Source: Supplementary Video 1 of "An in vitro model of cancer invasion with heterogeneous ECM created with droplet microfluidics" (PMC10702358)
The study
The authors use a microfluidic droplet maker to encapsulate human breast cancer cells in Matrigel beads about 100 µm across (a stand-in for basement membrane), then sandwich the beads between two layers of collagen I gel (a stand-in for stromal matrix). They film the cells in this two-matrix model and compare cell types and matrices.

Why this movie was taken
It is a live record of one bead containing several MCF-7 cells, a poorly invasive breast cancer line, embedded in collagen I and kept in culture medium. It is a single greyscale transmitted-light view from a camera inside the incubator, which took a picture every 15 min; the clock in the corner gives hours, from 0.0 to 91.8 h. No colour marker is visible in the frames seen. No scale bar is visible. The paper notes, for its stills of such samples, that dark regions in some images come from light refraction at the medium surface. The Matrigel edge may not be visible.

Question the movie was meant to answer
How do the size, shape and outline of the cell cluster, and the position of its cells, change over about four days, if at all?

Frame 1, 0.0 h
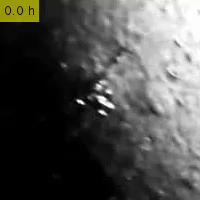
MCF-7 cells, a luminal breast cancer line, begin here as separate, rounded cells confined in a Matrigel bead, a laminin- and collagen IV-rich stand-in for basement membrane, with fibrillar collagen I outside as stroma. In other cultures these cells keep E-cadherin junctions, bind matrix through integrins, and make little of the membrane protease MT1-MMP. They therefore tend to divide and pull together into compact clusters rather than cut paths outward as single cells. The experiment tests whether that cohesion holds over four days: the group could grow by division, tighten by adhesion, shift as a unit, or send cells across the bead boundary into collagen.

At 0.0 h the group is loose. About half a dozen refractile bodies, probably single cells or touching pairs, lie close together but with gaps between them, and one sits apart from the rest. They share no smooth outline, so a compacted cluster has not yet formed. Cells fresh from encapsulation are usually round, with few spread contacts; the elongated look here may come from slanted refraction rather than true polarity. A faint curved line beside the group could be the bead's edge, but I can't confirm it, so the cells' distance from collagen remains unknown.

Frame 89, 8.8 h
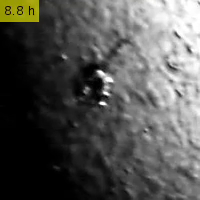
The MCF-7 cells are rearranging locally and probably starting to draw together, without leaving the group. Once the early shift of the whole field, shared by the gel's fixed marks, is discounted, the lowest cell barely moves, while the upper cells repeatedly change shape and spacing. By 6 to 9 h the bright patches line one side of a rounder, shared dark area, as if the cells were beginning to refract light as one body. E-cadherin contacts pulled in by cortical actomyosin could produce this over hours, with integrins giving traction on the Matrigel.

The outlying cell moves slightly inward, dims after about 4 h and looks round at 6 to 7 h. From about 7.8 h it shows two lobes with a dark line between them, and a second faint body appears just outside it. Rounding followed by two lobes would fit a division, but one cell changing shape under slanted light would look the same, and no chromosomes are visible. The bright patches elsewhere split and merge too readily to serve as a cell count, so my earlier estimate of about six is unreliable. No cell or protrusion visibly extends outward.

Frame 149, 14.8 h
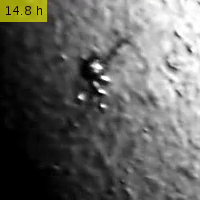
The MCF-7 cells keep exchanging positions instead of settling into a compact ball, so I correct my last note: the rounder shared body at 6 to 9 h was temporary. By 14.8 h the group is more open and slightly longer. Its upper end has moved away from the lowest cell, which drifts only a little, while nearby gel marks stay put, so the spreading is probably real.

Cohesion now looks local. The upper part holds together as a rounded mass from about 12.8 h, with smaller bodies trailing below it. On the opposite flank, the two faint bodies first seen near 8 h draw together from about 13 h and appear as one brighter body by about 14.4 h, still so at 14.8 h. This could be two cells making contact, or one stretched cell retracting and rounding; focus could contribute. The two lobes seen earlier therefore did not become two clearly separate, lasting cells, which leaves division open. Weak, renewable E-cadherin contacts and actomyosin pulling on Matrigel would probably allow such reshuffling. Modest separation within the group is not invasion.

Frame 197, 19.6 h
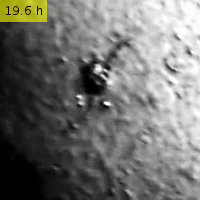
The MCF-7 cells are now compacting: the smaller bodies that trailed below the upper mass join it by about 16 h, and the joined body stays together through 19.6 h. Its ends barely move, so the cells seem to close the gaps between them rather than draw the whole group inward. Strengthening E-cadherin junctions and cortical actomyosin tension would probably do this. The earlier shared body came apart, so this one may too, and a darker outline alone cannot prove firm junctions.

The flank body, single and bright at 14.8 h, elongates by 16 to 17 h and becomes two adjacent bodies by 18 h, which persist. After its earlier apparent rounding, this fits a cell dividing, but two touching cells separating again remains possible without visible chromosomes. The lowest cell dims, then brightens almost in place, probably through changing shape or focus. These outlying cells remain outside the compact mass, and I see no invasive strand.

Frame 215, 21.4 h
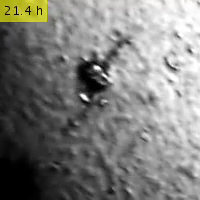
The compact MCF-7 mass is probably now recruiting its outlying cells. The flank pair stays as two bodies until about 20.4 h, then within roughly half an hour becomes one elongated body that shifts inward and, by 21.2 h, abuts the mass. The lowest cell also moves a little toward the mass and dims, but a gap remains. Nearby gel marks barely move, so this convergence is probably real. The mass broadens toward the flank as its internal pattern rearranges, so it isn't simply shrinking.

The quick inward step suggests a new contact being shortened by actomyosin, with E-cadherin perhaps holding it; traction through Matrigel could do the same, and overlap in depth could mimic contact. The pair's rejoining makes my division reading less secure: daughters can re-adhere, but one cell changing shape or two touching cells would fit as well. No new outward protrusion appears, and the dark line beyond the mass does not lengthen.

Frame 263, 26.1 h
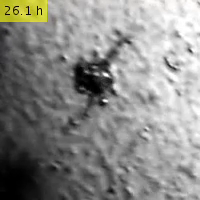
The MCF-7 mass is growing by recruitment: the brighter of the two cells beneath it moves up against it by 22.2 h and lies within its outline by 26.1 h, still moving along the edge in between. The mass becomes broader and squarer, with its internal pattern changing throughout, so its cells are probably still exchanging neighbours. E-cadherin contacts and actomyosin pulling could draw the cell in; added cells explain the larger outline without division, which I can't identify.

The other lower cell approaches, separates and nearly touches again, but remains distinct, so its adhesion looks tentative. Beside it, the mass pushes out a short point, clearest at 24.5 h, that has mostly withdrawn by 26.1 h. This is probably a probing protrusion or a shifting edge cell, not sustained invasion.

A thin line below the mass becomes clearer as the recruited cell leaves. Its far end stays put, so it could be a retraction fibre or matrix pulled taut rather than an advancing strand.

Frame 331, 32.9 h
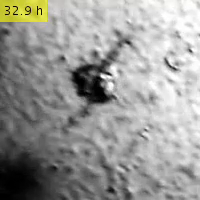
The MCF-7 group has probably become a single cohesive cluster, with its last nearby outlier drawn in. A body beneath the mass shifts toward the line's root by 27.1 h and back by 28.3 h, unless two cells alternate there. At 29.5 h it bulges from the lower edge, and by 30.7 to 31.9 h it has merged into the outline. The cluster lengthens on that side, so recruitment can explain the growth without division.

The side away from the bright flank is smoother and more uniform by 31.9 h, having lost the shifting bright spots seen until 29.5 h. Its cells may be sealing gaps through E-cadherin contacts and cortical tension, though changed depth or refraction could do the same. By 32.9 h its edge is uneven again, so compaction remains dynamic.

Short points appear on both flanks, but none extends. The line below outlasts the cell's absorption with its far end still fixed, favouring strained matrix or a persistent gel feature over a retraction fibre or invading strand.

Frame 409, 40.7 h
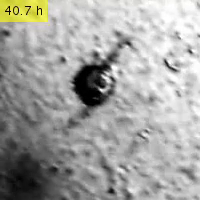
The MCF-7 cluster now rounds into a compact spheroid and keeps that form to 40.7 h. At 34.3 h it is still ragged, with a point on its lower flank and bright gaps or refracting cell edges inside. By 35.5 h the point has withdrawn, and by 36.7 h the outline is nearly circular. Its mean radius stays within a few per cent from then to 40.7 h, so the outline neither shrinks nor clearly grows, although thickening in depth could hide a change in volume.

E-cadherin adhesion and cortical actomyosin may together give the group tissue-like surface tension, which pulls protruding cells into line. Alternatively, the cells may have filled the round Matrigel bead, whose boundary with collagen would then set a circular limit. The bead's wall isn't resolved, and one cell earlier lay slightly outside this circle, so I can't choose between them.

Inside, the bright pattern keeps changing, so cells probably still shift or change shape beneath a stable boundary; I can't identify division or a lumen. The lower edge bulges slightly by 39.5 h, and fine bristles, perhaps filopodia, fringe the opposite flank without lengthening. The lines above and below stay unchanged. No cell leaves.

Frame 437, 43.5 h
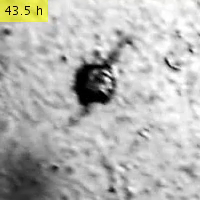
The MCF-7 spheroid is loosening its round form at the lower edge, where cells probably pull on the matrix against the cluster's surface tension. It stays nearly circular to about 42.1 h, then draws out a blunt corner by 42.7 h, exactly at the root of the line below. By 43.5 h a second bulge lies beside it with a shallow notch between, leaving the cluster squarer.

A cell gripping the line through integrins and contracting could make the corner, while actomyosin tension draws in the edge between two anchored or bulging cells. If the circular outline marked the edge of the Matrigel bead, the corner could instead be a first breach of it, but that edge isn't visible. Reshuffling inside could also push the edge out; the bright pattern breaks into finer streaks by 43.1 h, though refraction contributes. The line's far end stays fixed, so it may be a matrix strand offering a foothold rather than a cell extension. The fringe on the opposite flank persists without lengthening. No cell leaves, and I can't identify division.

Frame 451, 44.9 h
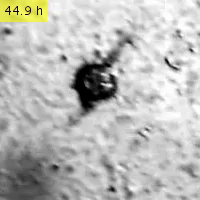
The MCF-7 cluster is drawing out a single tapered projection where its lower edge meets the line, while surface tension probably smooths the rest of that side. By 43.7 h the notch has gone and the corner is pointed. By 44.3 h the point reaches farther along the line, and the neighbouring bulge has drawn back into a slanting edge; the teardrop shape then holds to 44.9 h. The second bulge was therefore brief, which weakens my idea of two anchored cells.

The line's far end stays put while its near part disappears into the broad-based point, so an edge cell is probably spreading onto the line rather than reeling it in. Integrin adhesion and actin-driven extension could supply the grip, with E-cadherin holding that cell to its neighbours. This is a short, attached projection, not yet invasion.

Inside, the refractile pattern keeps changing; a darker, rimmed centre at 44.9 h is too new to call a lumen.

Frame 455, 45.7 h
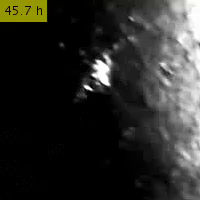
The MCF-7 spheroid shows no measurable change here. It keeps its teardrop form unchanged from 44.9 to 45.1 h, so the edge cell's projection holds for that short time, but its fate after that can't be read.

By 45.7 h the lighting has changed abruptly, probably through refraction at a disturbed or tilted medium surface, and the gel's marks have reversed contrast along with the cells. The bright, jagged patches are therefore probably light bent by the dense cluster, not cells breaking apart, dying or scattering. A faint taper persists on the lower side, consistent with the projection remaining attached, but neither its length nor the true outline can be measured. The field has also shifted, so the apparent displacement isn't evidence of migration.

If the medium was exchanged or the dish was moved, fresh serum, cooling or mechanical disturbance could alter contractility and adhesion. That is a guess, but later shape changes may not be spontaneous. The dark, rimmed centre can no longer be followed.

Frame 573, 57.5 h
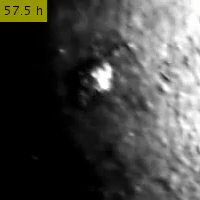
The MCF-7 spheroid stays in place and probably remains one cohesive body through 57.5 h, despite the disturbance. The field shifts by 47.7 h, but relative to the gel's marks the cluster's bright, light-facing side barely moves over almost 12 h, so there is no sign of collective migration. Its lobes change repeatedly, perhaps as E-cadherin-linked cells adjust contacts and cortical tension, though shifting refraction could do the same. As the shade recedes by 57.5 h, a dark, faintly textured region emerges beside that bright side, probably the rest of the cluster; the bright patch therefore cannot measure its size.

Below the cluster, near the earlier taper, a small body brightens by 48.7 h and stays bright in place to about 54.3 h. It dims abruptly at 54.9 h as a blurred glare crosses the field, but is visible again from 55.3 to 56.7 h. By then it lies on the lower margin of the emerging dark region, and it is no longer distinct at 57.5 h. It could be the projection's tip rounded up, or a peripheral cell that the cluster keeps or takes in; the darkness between it and the bright side doesn't prove detachment. I see no sustained outward advance, but a thin strand could be hidden in shade.

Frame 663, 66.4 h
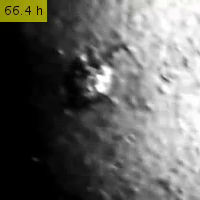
The MCF-7 spheroid stays anchored while its cells probably keep changing shape or exchanging places. Its bright, light-facing side moves no more than the gel's marks over these nine hours, so there is still no collective migration. As the shade recedes, lobes appear in the dark region beside it by 61.9 to 63.4 h and keep changing through 66.4 h. This supports that region as part of the cluster, with cells probably remodelling under E-cadherin adhesion and cortical tension, but better lighting prevents reading it as growth.

A small body on the upper, shaded edge, absent or faint at 61.9 h, is bright by 63.4 h, holds its place at 65.0 h and dims by 66.4 h. The rise outpaces the slow clearing, so an edge cell may have rounded up and then flattened, as in mitosis or blebbing, though tilting or refocusing could also do this. I see no daughter cells, and the dark gap doesn't prove detachment. No strand extends outward; the line above stays fixed.

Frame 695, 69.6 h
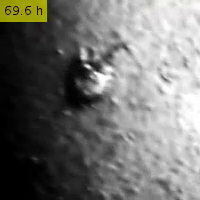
The MCF-7 spheroid stays anchored and cohesive while cells at its upper edge probably keep changing shape. The small body there brightens again by 67.0 h, then fades to a paler form beside a dark partner through 69.6 h, while neighbouring gel marks hold still. It also comes to lie slightly farther out. An edge cell may be bulging or blebbing as cortical tension shifts, with its pale and dark sides the two faces of one body under slanted light. This repeated brightening weakens my suggestion that it rounded once, as in mitosis; no daughters can be resolved.

Within the main body, bright lobes break up and rejoin, and by 69.6 h they blend into the textured region beside them, bounded by a rounder dark margin. That fits one spheroid whose cells adjust contacts through E-cadherin and actomyosin, though clearing shade also reveals more of it, so I can't claim compaction or growth. The line above stays fixed, and no strand advances into the matrix.

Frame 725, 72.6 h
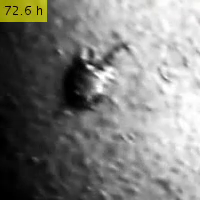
The MCF-7 spheroid stays anchored while cells along its lower, light-facing edge probably bulge outward. That edge is a smooth dark margin until about 70.2 h. The refractile pattern inside then breaks into streaks by 71.0 h and into two lobes by 71.6 h. By 72.2 h a dark patch roughens the margin, and by 72.6 h it is a small arched body reaching slightly beyond the former edge, while neighbouring gel marks hold still. An edge cell may be rounding or pushing out as cortical tension eases locally, with E-cadherin keeping it attached; slanted refraction could exaggerate this, and it is too new to call a protrusion. The rounder, blended form at 69.6 h was therefore brief.

The upper-edge body keeps its paired pale and dark faces throughout, favouring a lasting bulge or attached cell over repeated blebbing. The line above stays fixed, and I see no division, departing cell or invading strand.

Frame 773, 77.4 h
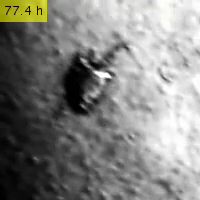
The MCF-7 spheroid reabsorbs its newest edge bulge and then lengthens slightly without leaving its place. By 73.4 h the arched body at the lower edge has merged into a smooth dark margin, so it was a brief bulge, probably drawn back by cortical tension and E-cadherin contacts. From 75.0 h the lower end reaches a little farther while the light-facing flank becomes a straighter, slanting edge, leaving a narrower oval by 77.4 h. Gel marks hold still, so cells are probably redistributing within the group rather than migrating together; growth needn't be invoked.

At the upper edge, the pale body fades by 74.2 h while its dark partner stays. This weakens my reading of them as two faces of one lasting bulge: a cell may have flattened or rejoined the cluster beside a separate structure, though refraction could contribute.

A faint dark streak below the shaded side becomes clearer, but receding shade may simply expose the earlier line. I see no division or departing cell.

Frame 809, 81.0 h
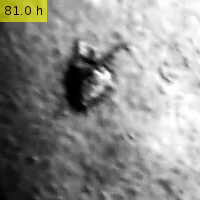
An MCF-7 cell at the upper edge is probably pushing out of the spheroid while staying attached. Faint marks appear beyond that edge at 78.0 h, and by 78.6 h they form a pale body beside the fixed dark partner. From 79.8 h the cluster's shaded margin tapers up alongside it, and by 81.0 h the body is larger and rounder, reaching farther out than at any point since 77.4 h, while gel marks hold still. Growth over about three hours makes flicker unlikely.

Actin-driven spreading with integrin grip could carry the cell out; local loss of cortical tension or crowding from neighbours could also extrude it. A dark line now crosses its base, perhaps a cell boundary, but it doesn't prove detachment. Because the pale body returned while its partner stayed put, they are probably separate structures. Earlier bulges here withdrew, so this isn't yet invasion.

The light-facing flank fills out again, so the narrow oval was brief. I see no division.

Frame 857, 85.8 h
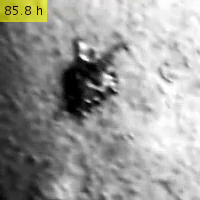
The MCF-7 spheroid keeps its upper-edge bulge attached while its main body roughens, and a second, much thinner process starts from its lower edge. The pale upper body stops advancing, holding the same outer limit from 81.0 to 85.8 h. A small bright spot appears at its base by about 82.2 h, strengthens by 84.2 h and joins it by 85.0 h, leaving a bright rim against the cluster. A neighbouring cell may be bulging into that neck, or the pushed-out cell may be broadening its contact there.

The lower margin creeps outward from about 82.6 h, and at 85.0 h a faint, narrow extension appears beyond it and stays to 85.8 h. Actin-driven protrusion of an edge cell with integrin grip would fit, though it is still short and too new to call invasion. Over the same hour the broad inner lobes break into small streaks and beads. Individual cortical contractility may be outweighing the E-cadherin cohesion that smoothed the surface, though blebbing from stress or refraction could look similar. Gel marks hold still, so the cluster stays anchored. The blurred bright patches that come and go nearby are probably out-of-focus material, not departing cells. I can't identify division.

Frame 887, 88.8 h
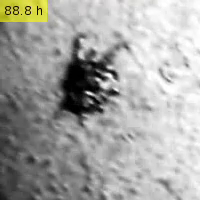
The MCF-7 spheroid redistributes its cells toward the lower, light-facing flank while two outgrowths persist, one above and one below. That flank is still slanted at 86.2 h, starts to fill by 86.8 h and is occupied by knobbly bodies from 87.4 h, while gel marks hold still. Because the new contour lasts to 88.8 h as the bright pattern inside keeps changing, cells have probably shifted or bulged there rather than merely flickered. Division or swelling could also contribute, but I can't resolve daughters.

The upper bulge starts to lengthen again: its tip holds to about 87.4 h, then moves outward through 88.2 h to 88.8 h, as its bright basal rim fades. From the lower edge, the thin process seen at 85.0 h is still there and becomes a distinct, slender stalk by 88.8 h, its reach little changed. Two attached processes entering matrix on opposite sides suggest edge cells pushing out with actin and gripping by integrins against the cluster's tension. Without the bead's edge I can't tell whether they are in Matrigel or collagen.

The lower shaded corner also becomes more pointed from about 87.4 h, but remains short and broad-based. No cell departs.

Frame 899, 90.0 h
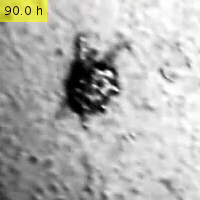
The MCF-7 spheroid pulls in its lower shaded corner and becomes rounder there, while both outgrowths remain extended. The corner is still pointed at 89.8 h. By 90.0 h the dark mass has drawn back from it into a smooth curve, a larger shift than the slight drift of the gel marks. A faint patch stays where the corner pointed; it was already there at 88.8 h, so it may be gel or a thin cell remnant. A step this quick fits an edge cell losing integrin grip and recoiling under cortical actomyosin tension, with E-cadherin holding it to neighbours, though changed refraction could exaggerate it.

The upper process keeps the length gained by 88.8 h and creeps out slightly more, as its pale body breaks into smaller bright parts. The slender stalk below the cluster also persists, now ending in a small dark tip. The recoil is therefore local: two processes hold their ground while one corner gives way, so cohesion has not simply regained the whole edge.

The light-facing flank stays filled, supporting a lasting redistribution there. Streaks emerge within the shaded half only at 89.8 to 90.0 h, so cells or lighting may be changing; I can't identify division. No cell leaves.

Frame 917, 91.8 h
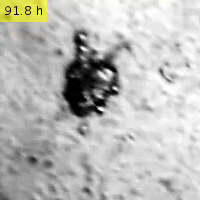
The MCF-7 spheroid ends the movie anchored, with an upper outgrowth that is still lengthening. Its tip moves farther out between 90.0 and 91.8 h while nearby gel marks hold still, until the process is about one cell wide and roughly half as long as the main body. It also becomes a row of small rounded bodies: two bright spots stand out by 91.0 h and a third near the base by 91.8 h. It may be several cells in file, or one process beading as cortical tension pinches it; slanted refraction sharpens the beads. Knobs also appear along the light-facing flank, and the upper shaded shoulder swells only between 91.4 and 91.8 h.

Below, the tip of the thin stalk moves outward while the stalk itself thins, leaving by 91.8 h a small ring-edged body across a gap. It could be a small cell or a fragment shed outward, and a fine tether may be unresolved.

Over four days, loose cells gather into one cluster that enlarges and then sends out an attached process for hours. That fits early, collective-style invasion, but the bead's edge is unseen, so entry into collagen can't be confirmed from these frames. Late stress blebbing, death and division remain unproven.

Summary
MCF-7 cells behave here as a cohesive, restless group that finally extends an outgrowth. E-cadherin contacts and cortical actomyosin probably pull cells together, while integrin grip and local contractility deform the edge; none of these molecules is imaged.

Separate bodies at 0.0 h reshuffle, compact by 19.6 h and recruit nearby cells, forming one cluster by about 33 h. It is nearly circular from 36.7 to 42.1 h at a steady radius, then draws out a tapered projection at 42.7 to 45.1 h.

A disturbance by 45.7 h changes the lighting, shifts the field and rotates it by about 8°, so shape is uncertain until the shade recedes.

Some later edge bulges are reabsorbed, as at 73.4 h. One at the upper edge pushes out from 78 to 81 h, pauses, then lengthens again from about 87.4 h to the end. A thin lower process appears at 85.0 h and ends as a small body across a gap. No unambiguous division is seen.

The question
The movie answers much of it. Scattered cells (0.0 h) become a round cluster (36.7 h), then a larger oval (77.4 h) and a knobbly body with a beaded upper process about half its length (91.8 h). The outline covers roughly 1.7 times more area at the end than at 44.9 h, while gel marks keep their spacing. No outlier is seen joining from outside in that time, although shade hides many hours.

Cells rearrange locally and the cluster's centre shifts modestly, but it doesn't migrate away. The movie's legend says that the cells proliferate to fill the bead during the first two days, then break through the Matrigel–collagen interface as a protrusion. The round, steady outline at 36.7 to 42.1 h and the late upper process fit that account. The frames alone cannot show it, because nuclei and the bead's edge are not visible. The lower ring-edged body may be detached.

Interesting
First, the outline hardly changes while round, then is much larger after the shade clears, mainly toward the lower side once rotation is allowed for. Proliferation in a confining bead followed by escape would fit; swelling or flattening could also contribute. I am confident of the larger projection, less so of the cause. Nuclear-labelled confocal volumes, EdU and a labelled bead would separate these.

Second, a projection forms at 42.7 to 45.1 h at the root of a line whose far end stays fixed, and the enlarged cluster later covers roughly that place. A matrix strand may offer a foothold for contact guidance. My confidence is low, because the line could be an unrelated gel feature. Collagen reflection imaging, bead tracking and integrin β1 blockade would test it.

Third, the upper process grows in two steps over about 14 h and stays attached, in a line regarded as poorly invasive. In other work, MCF-7 spheroids on fibrillar collagen spread cohesively, and the balance of cortical tensions controls how far [PMC11696905]. In breast tissue explants, sustained invasion needed stromal collagen and began at protruding regions [PMC3720598]. I am confident of the growth, but not whether it is a file of cells or one beading process. Membrane and nuclear labels, a live death dye and ROCK inhibition would help.

